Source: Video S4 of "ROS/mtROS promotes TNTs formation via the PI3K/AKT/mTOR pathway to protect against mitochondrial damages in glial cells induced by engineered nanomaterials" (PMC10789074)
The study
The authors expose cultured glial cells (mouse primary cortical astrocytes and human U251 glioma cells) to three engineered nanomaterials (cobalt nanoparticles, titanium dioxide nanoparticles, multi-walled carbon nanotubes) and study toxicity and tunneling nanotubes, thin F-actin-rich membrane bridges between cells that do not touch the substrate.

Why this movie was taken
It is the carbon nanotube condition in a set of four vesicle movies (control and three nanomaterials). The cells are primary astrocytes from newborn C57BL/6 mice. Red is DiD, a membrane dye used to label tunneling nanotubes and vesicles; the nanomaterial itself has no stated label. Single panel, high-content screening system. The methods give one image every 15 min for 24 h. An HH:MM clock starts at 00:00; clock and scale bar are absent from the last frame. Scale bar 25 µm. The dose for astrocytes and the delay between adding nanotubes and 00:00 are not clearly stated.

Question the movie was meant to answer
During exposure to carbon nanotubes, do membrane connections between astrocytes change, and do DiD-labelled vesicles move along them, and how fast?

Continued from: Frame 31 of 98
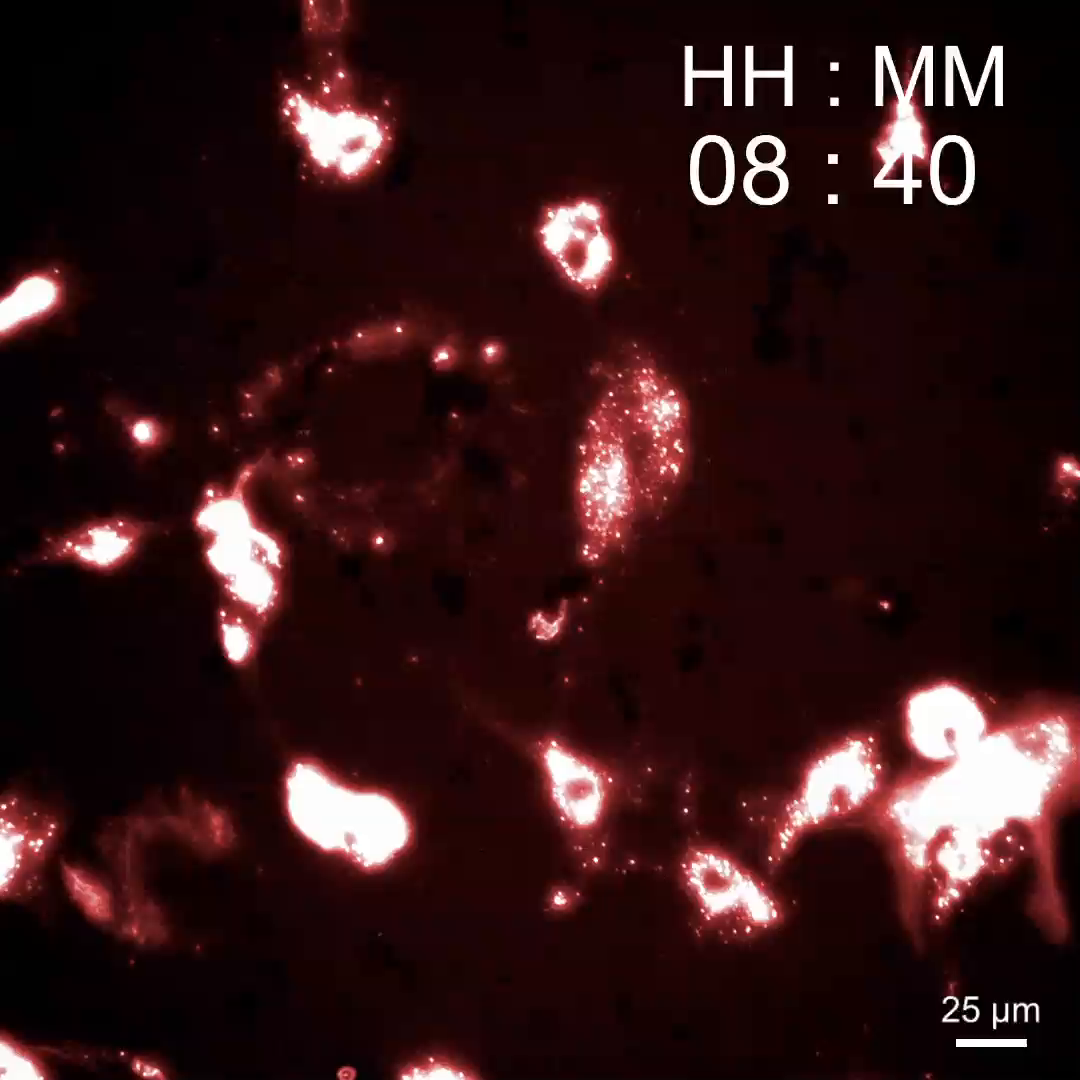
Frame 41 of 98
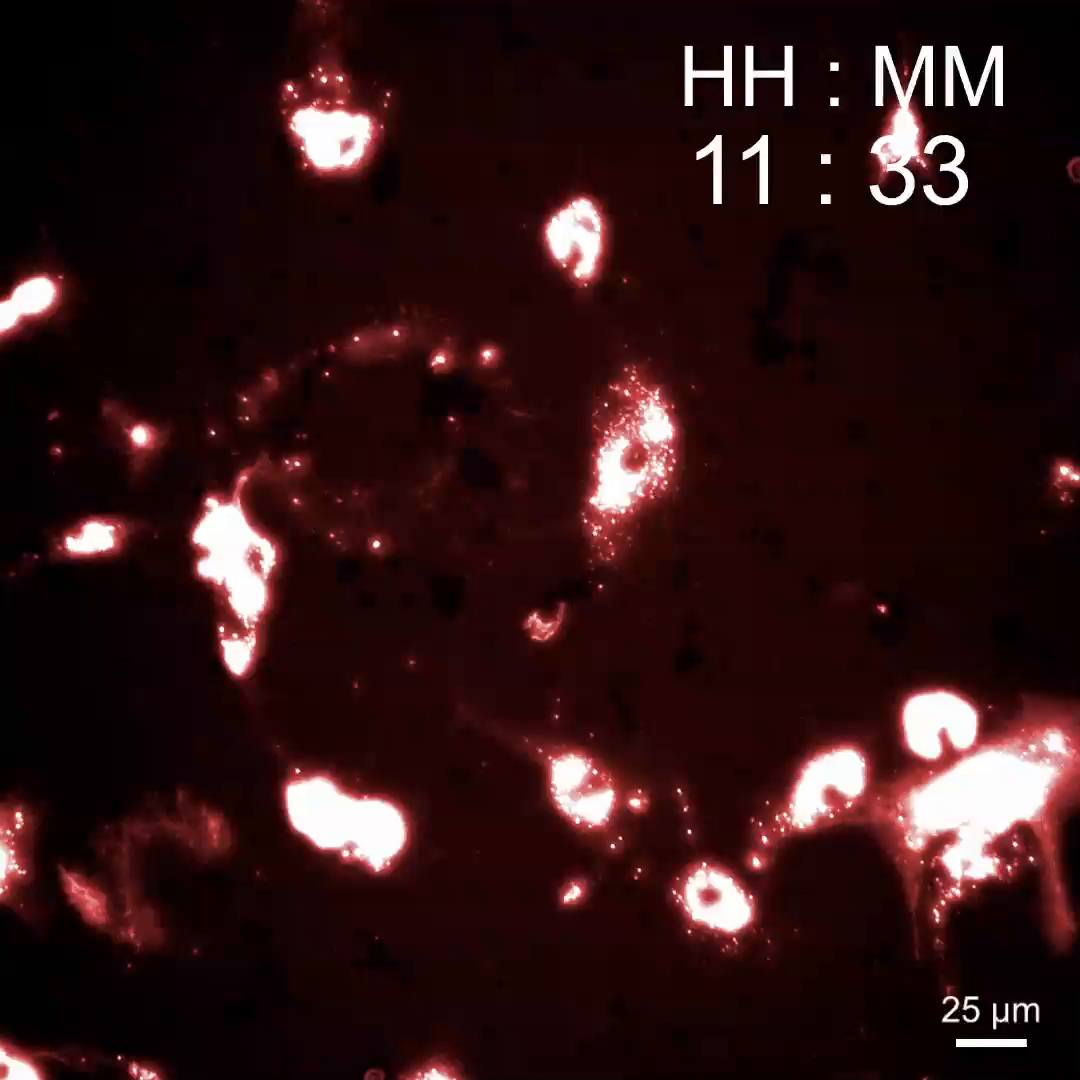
The astrocytes continue to contract around their nuclei, and the central cell now catches up. Its two vesicle clusters merge between about 09:30 and 10:40 into a bright DiD ring around the nucleus while its edges draw in, consistent with inward transport of endosomes and lysosomes plus cell thickening.

In the right-hand group, the spindle-shaped lower cell rounds into a disc about 25 µm across, and a clear gap opens between the rounded upper cell and the saturated mass. The group's downward extensions thin to strands. Contraction is therefore loosening contacts, although astrocytes in the untreated control movie also compact around their nuclei over these hours.

Around the contracting cells, rows of puncta remain nearly fixed for hours, too static for motor-driven cargo. They are probably membrane left on retraction fibres, possibly migrasomes. The small body from 09:32 beside the teardrop cell could be similar. The ring's puncta also barely move, so it may be a cell remnant rather than an active astrocyte.

On the faint lower-left thread, a single weak bead appears at 10:06 and advances about 9 µm toward the lower cell by 11:33, slowing as it goes. That average of 6 µm/h suits slow towing with the membrane better than steady motor transport, though stops and reversals between images would be missed.

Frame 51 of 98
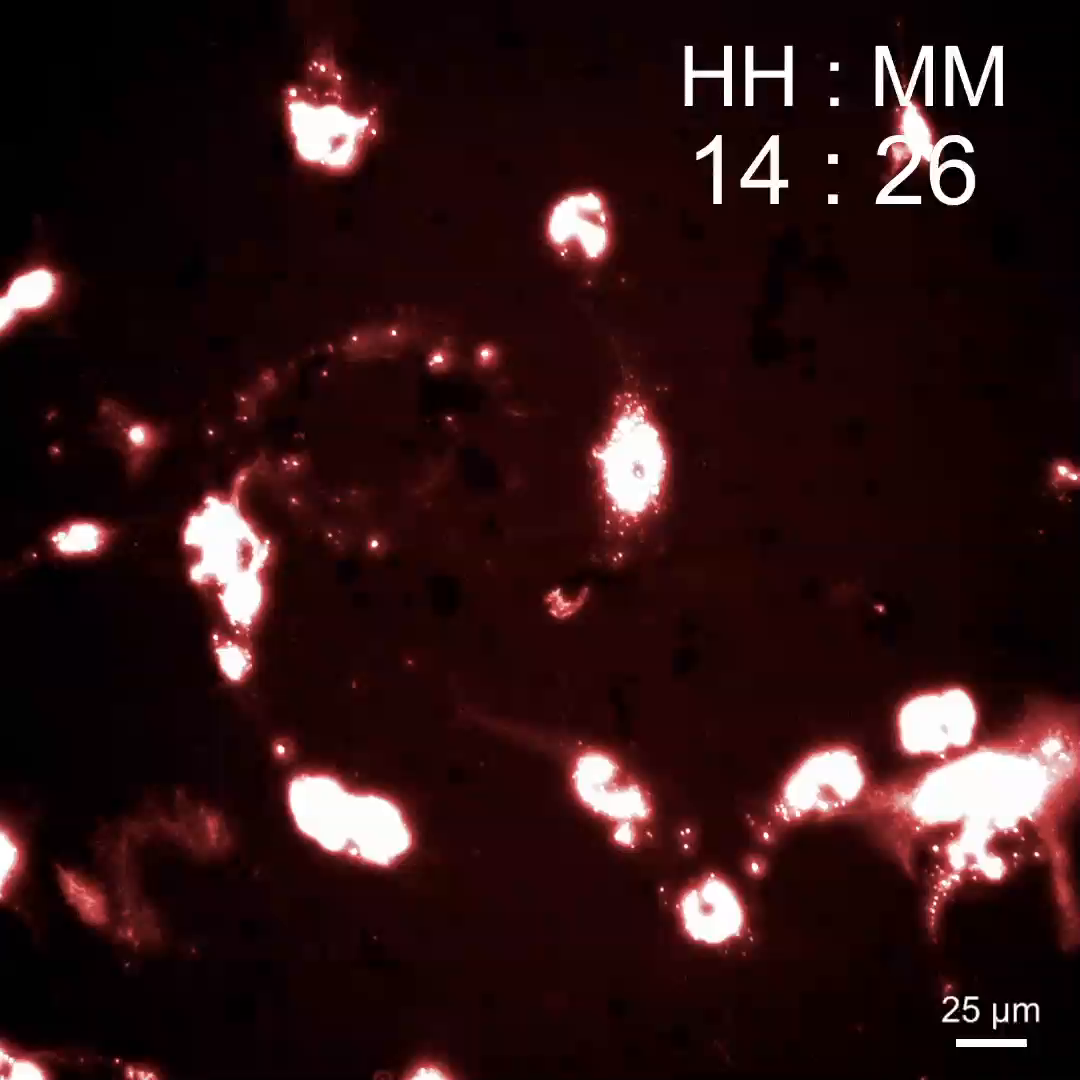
The astrocytes keep contracting, and the teardrop cell is also moving while gathering in pieces of itself. Its body advances about 10 µm away from its former edge, leaving a long, faint tail, while a small DiD-rich body travels about 25–30 µm to meet it by 14:26. That body is the cell's own former lower corner, left behind during its earlier contraction, and a row of puncta had linked the two. It starts to move from about 11:00 and approaches at near 9 µm/h, far slower than motor-driven vesicle transport, so the cell is probably reeling it in on a retraction fibre. The separate body noted at 09:32 joins the cell's opposite flank by about 12:10.

The central cell compacts mainly between 12:25 and 13:34, its scattered vesicles merging into a saturated mass around the nucleus. From about 13:51 a faint strand appears to reach from it toward the small cell above, a possible bridge or retraction fibre.

The bead on the lower-left thread brightens abruptly at 11:50, at the point it had reached, then creeps about 4 µm closer to the lower cell by 13:17 and stops roughly 10 µm short of its edge. Cargo gathering at one place could brighten it, but a focus change could too. In the right-hand group, one downward strand retracts. The ring's puncta stay fixed, again suggesting remnants.

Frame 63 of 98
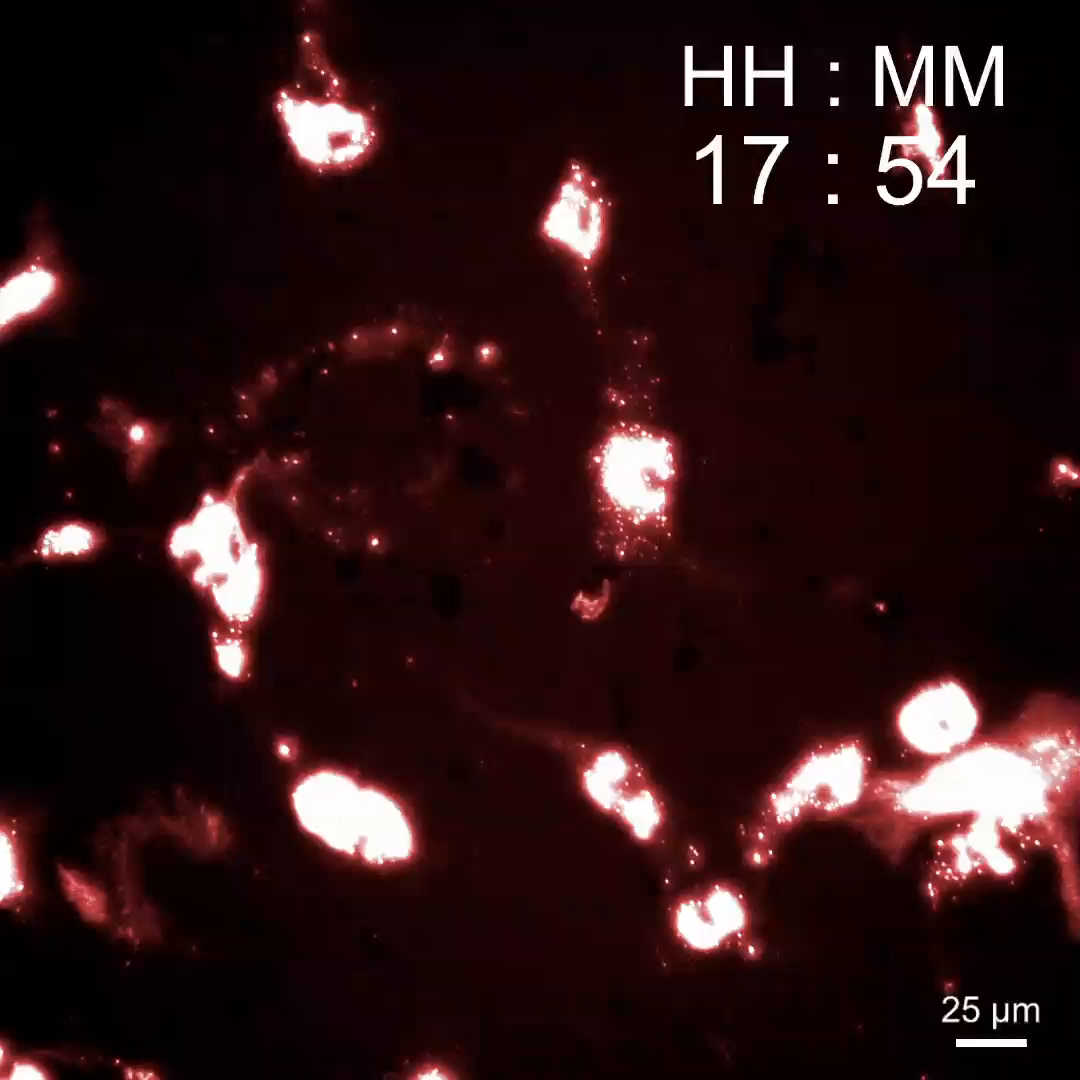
Several astrocytes reverse part of their contraction, showing that they can still remodel their shape. From about 16:45, vesicles spread out at both poles of the central cell. The small cell above changes from round to diamond-shaped and by 17:54 has a thin, punctate tail pointing toward it. In the right-hand group, the cell nearest the disc elongates toward its outlying puncta. Renewed actin-driven spreading, with outward vesicle transport along microtubules, could explain this; cell thinning or sharper focus could contribute.

The tail and the central cell's puncta nearly close the gap, strengthening the candidate bridge, but continuity, substrate contact and cargo direction remain unresolved.

The teardrop cell takes its former corner back into its outline by about 15:01, leaving one two-lobed shape. Since this piece began as part of the same cell, reabsorption is more likely than fusion with or engulfment of a neighbour, although close apposition would look alike. The crescent beside the old neck shifts roughly 9 µm, so it is not firmly anchored; loose debris or passive towing is plausible. The lower-left bead stays put.

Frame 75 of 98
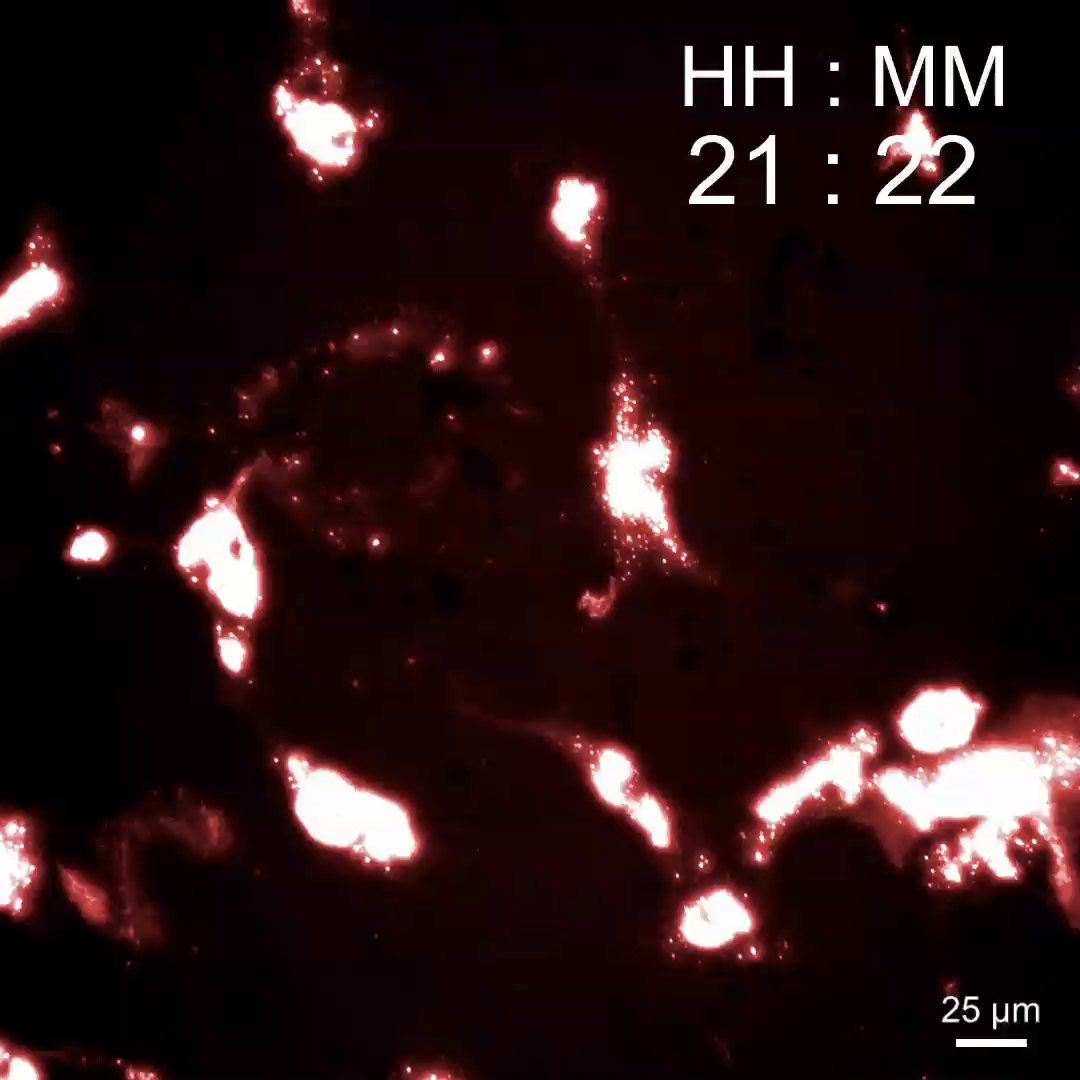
Shape remodelling now diverges between neighbouring astrocytes. The central cell, broadly fringed with vesicles at 17:54, becomes polarised: a tapered arm grows away from the small cell from about 18:29, and its upper vesicles converge into a narrow process by 20:47. Actin-driven protrusion with microtubules guiding vesicles into the new arms would explain this. Another punctate arm meets the crescent, which barely moves, so it may be adherent debris or a remnant.

The small cell above instead compacts and hides its nucleus. Puncta nearly spanned the gap at 19:03, but most have gone by 21:22, while a faint strand still runs between the two cells. The link therefore seems to outlast the vesicles on it, which may have moved into either cell or out of focus; transfer is not shown.

The small left-hand cell jumps about 8 µm toward its neighbour between 20:47 and 21:22 and rounds up without its outer tail, probably recoiling after an adhesion released. The lower-left cell puts out a short tip and takes up its thread's bead between about 20:13 and 20:30. Two small puncta then appear on the thread beyond the new tip and lie about 5 µm farther out by 21:04, before only one is left close to the cell at 21:22. Vesicles seem to move out and back on this cell's end of the thread, without crossing.

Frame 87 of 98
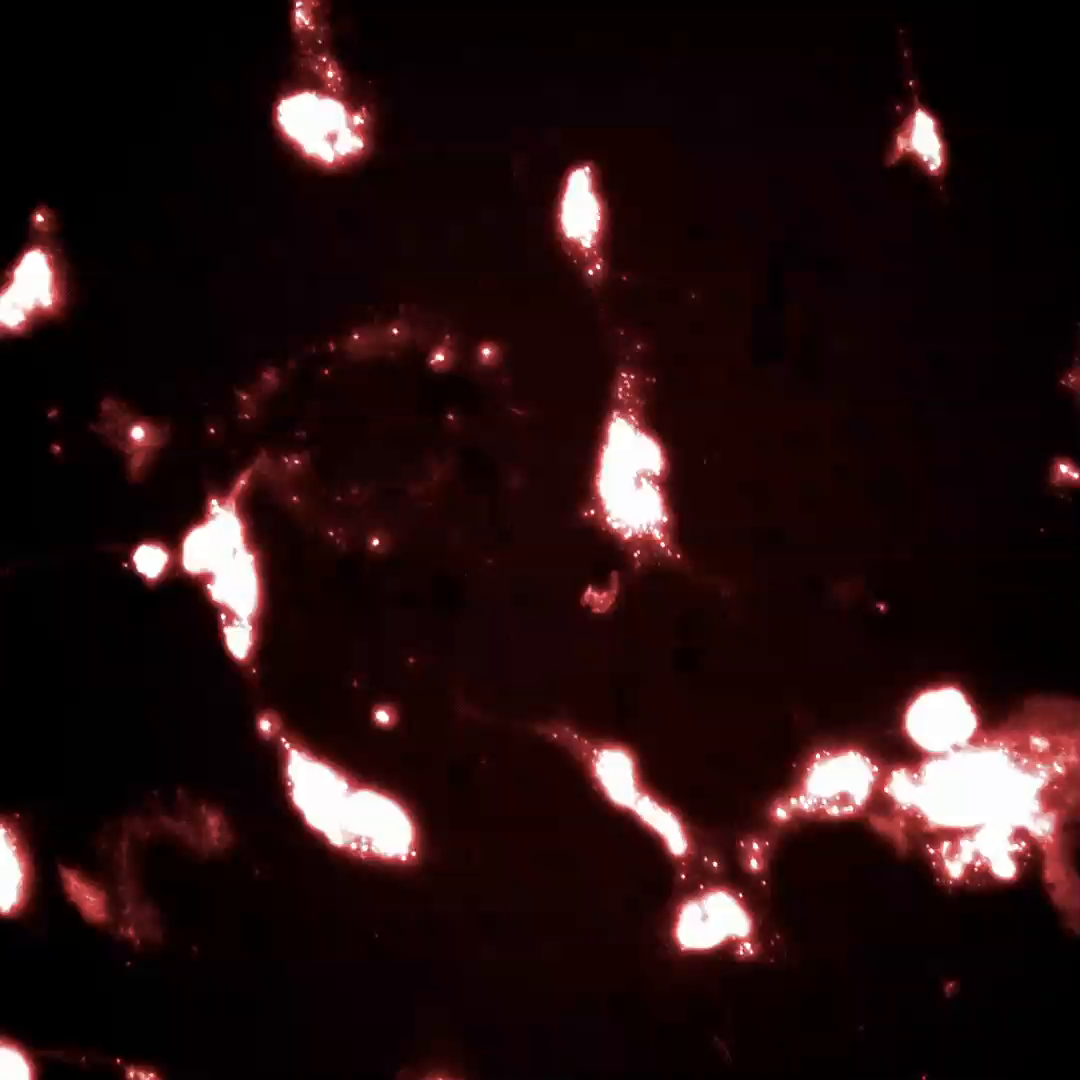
The astrocytes keep remodelling their contacts. The lower-left cell sends beads onto its thread from 22:31, and by 23:40 a DiD-rich lobe extends toward the left-hand cell. The lobe then withdraws, leaving a bead about 15 µm from the cell by 23:58. In the next new image that bead has gone and the cell end is blunt; one image later a bead is back at a similar distance. The lower cell is thus pushing label out and drawing it back within an image or two, through vesicle traffic or pulses of membrane swelling. The line of puncta nearly bridges the two cells, but nothing is seen to cross.

The small left-hand cell moves about 12 µm by 21:56, then only 10 µm more, trailing a faint fibre and nearly touching its neighbour. Fast then slow fits elastic recoil followed by reeling-in or crawling.

The central cell withdraws its arm from the crescent, which stays behind, supporting an adherent remnant. Its upper puncta and the elongating small cell narrow their gap again, so that candidate link is dynamic. In the right-hand group one cell shortens, leaving a punctate remnant, while its neighbour rounds smoothly, possibly from stress, death or mitosis. The round body that appears at 23:06 has no visible parent and is probably debris.

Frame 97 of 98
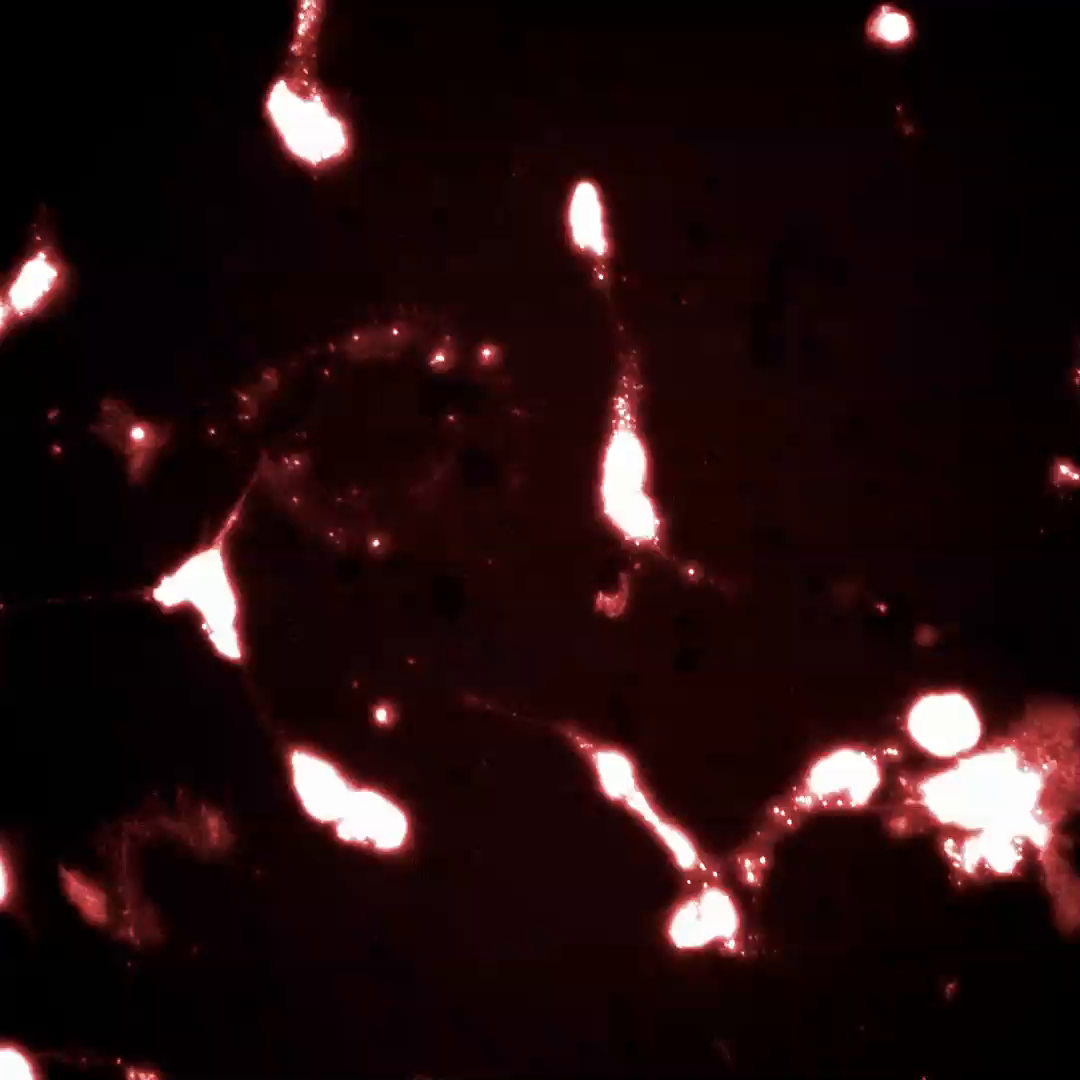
The astrocytes now look held under tension between their remaining attachments. The small left-hand cell closes its last gap and merges outlines with its neighbour, forming a three-cornered body with straight fibres pulling from two corners. Fusion, engulfment or tight apposition would look alike, but reeling-in along the trailing fibre fits. The upper-right cell instead holds for most of the interval, then over the last three image steps, about 50 minutes, moves nearly 40 µm along its former thread and rounds up, leaving puncta behind. It covers about 9 µm in each of the first two steps and 20 µm in the last, so pulling along the thread probably ended in adhesion release and recoil.

The lower-left thread carries a changing set of beads, then a row of about four. The row collapses to one bead about 10 µm from the lower cell and then disappears, while a faint strand still joins the cells. Nearby puncta stay sharp, so focus loss is unlikely. Return to the lower cell is the simpler reading, as happened on this thread before, and nothing is seen to enter the upper cell; the imaging interval still hides the true speed.

The central and small cells now appear linked by a nearly continuous thin strand, strengthening that candidate bridge, though substrate contact is unknown. Over roughly three hours, the smooth round body in the right-hand group never divides, which argues against mitosis.

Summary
Astrocytes spread and stay joined through adhesions, actomyosin and microtubules, while endocytosis carries surface DiD into endosomes and lysosomes. At 00:00 most cells are broad sheets joined by thick processes. From about 00:52 to 04:37 they accumulate labelled vesicles, each on its own schedule. Between about 03:00 and 14:00 most contract around the nucleus, thinning or losing contacts; the cell below the former neck shrinks by 07:30 and the central cell by 13:34. Rows of puncta stay behind. From about 16:45 some cells partly re-extend, so contraction is not simply terminal. Late on, cells polarise, recoil and reconnect: the left-hand pair merges outlines, and a thin strand appears to join the central and small cells. At least one rounded cell never respreads and may be stressed or dying. The last images lack a clock; its pace would put frame 97 near 27:44, whereas 15-minute spacing gives 24 h. In the untreated control movie astrocytes also fill with vesicles, compact and send out thin, punctate processes, so none of these behaviours is specific to nanotubes. Loading plateaus later there (about 08:00–11:00 rather than 03:00), but this is one dimmer field and cannot establish an effect. The dark clumps are absent from the control, which supports reading them as nanotube agglomerates.

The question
Partly. Connections clearly change: the thick process of frame 8 thins to a beaded thread by frame 19 and a faint trace by frame 31, while the central-to-small-cell link approaches continuity (63), loses most of its puncta but keeps a faint strand (75), and looks nearly continuous at 97. Neither can be called a tunneling nanotube, because actin content and substrate contact are not shown. DiD-rich beads do move along the lower-left thread. From 05:12 to 08:05 they withdraw about 30 µm toward the lower cell, and a single bead advances 9 µm the same way from 10:06 to 11:33. Later, beads come out from that cell and disappear again (frames 73–97). None is seen entering the upper cell, so transfer is unproven. Net rates are about 6–11 µm/h, with roughly 10 µm in the largest step between images; these are lower limits, because images are 15–17 minutes apart, some repeat, and motor-driven cargo could cross between them. The control shows moving membrane too, so one field each cannot say whether nanotubes change links or cargo speed.

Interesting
1. Threads may form in two ways: as joined astrocytes contract and part, or by outgrowth. The lower-left thread emerges from a thick process, whereas in the control a thin process lengthens to about 65 µm between roughly 13:00 and 21:00 without reaching a partner. Both routes, cell dislodgement and protrusion, are described for tunneling nanotubes (PMC13237313). I am moderately confident. Imaging every few seconds in three dimensions with an actin reporter, with and without myosin inhibition, would test this and show whether either hangs free.

2. Puncta around retracted cells and along the ring barely move for many hours. They could be migrasomes or retraction-fibre remnants. I am confident they are static, but unsure of identity. TSPAN4 labelling, electron microscopy and a nuclear dye would help, as would checking whether neighbours take them up.

3. The teardrop cell seems to recover a piece of itself. Its former lower corner is left behind by 08:40, is drawn in at roughly 9 µm/h, and joins the cell's outline by about 15:01. By frame 97 the cell is stretched into two lobes with a narrow waist, which may be its own reshaping rather than a failed fusion. I am fairly confident of the origin, less so of full reabsorption. A cytoplasmic reporter with an actin label would show whether the piece stays continuous with the cell throughout.

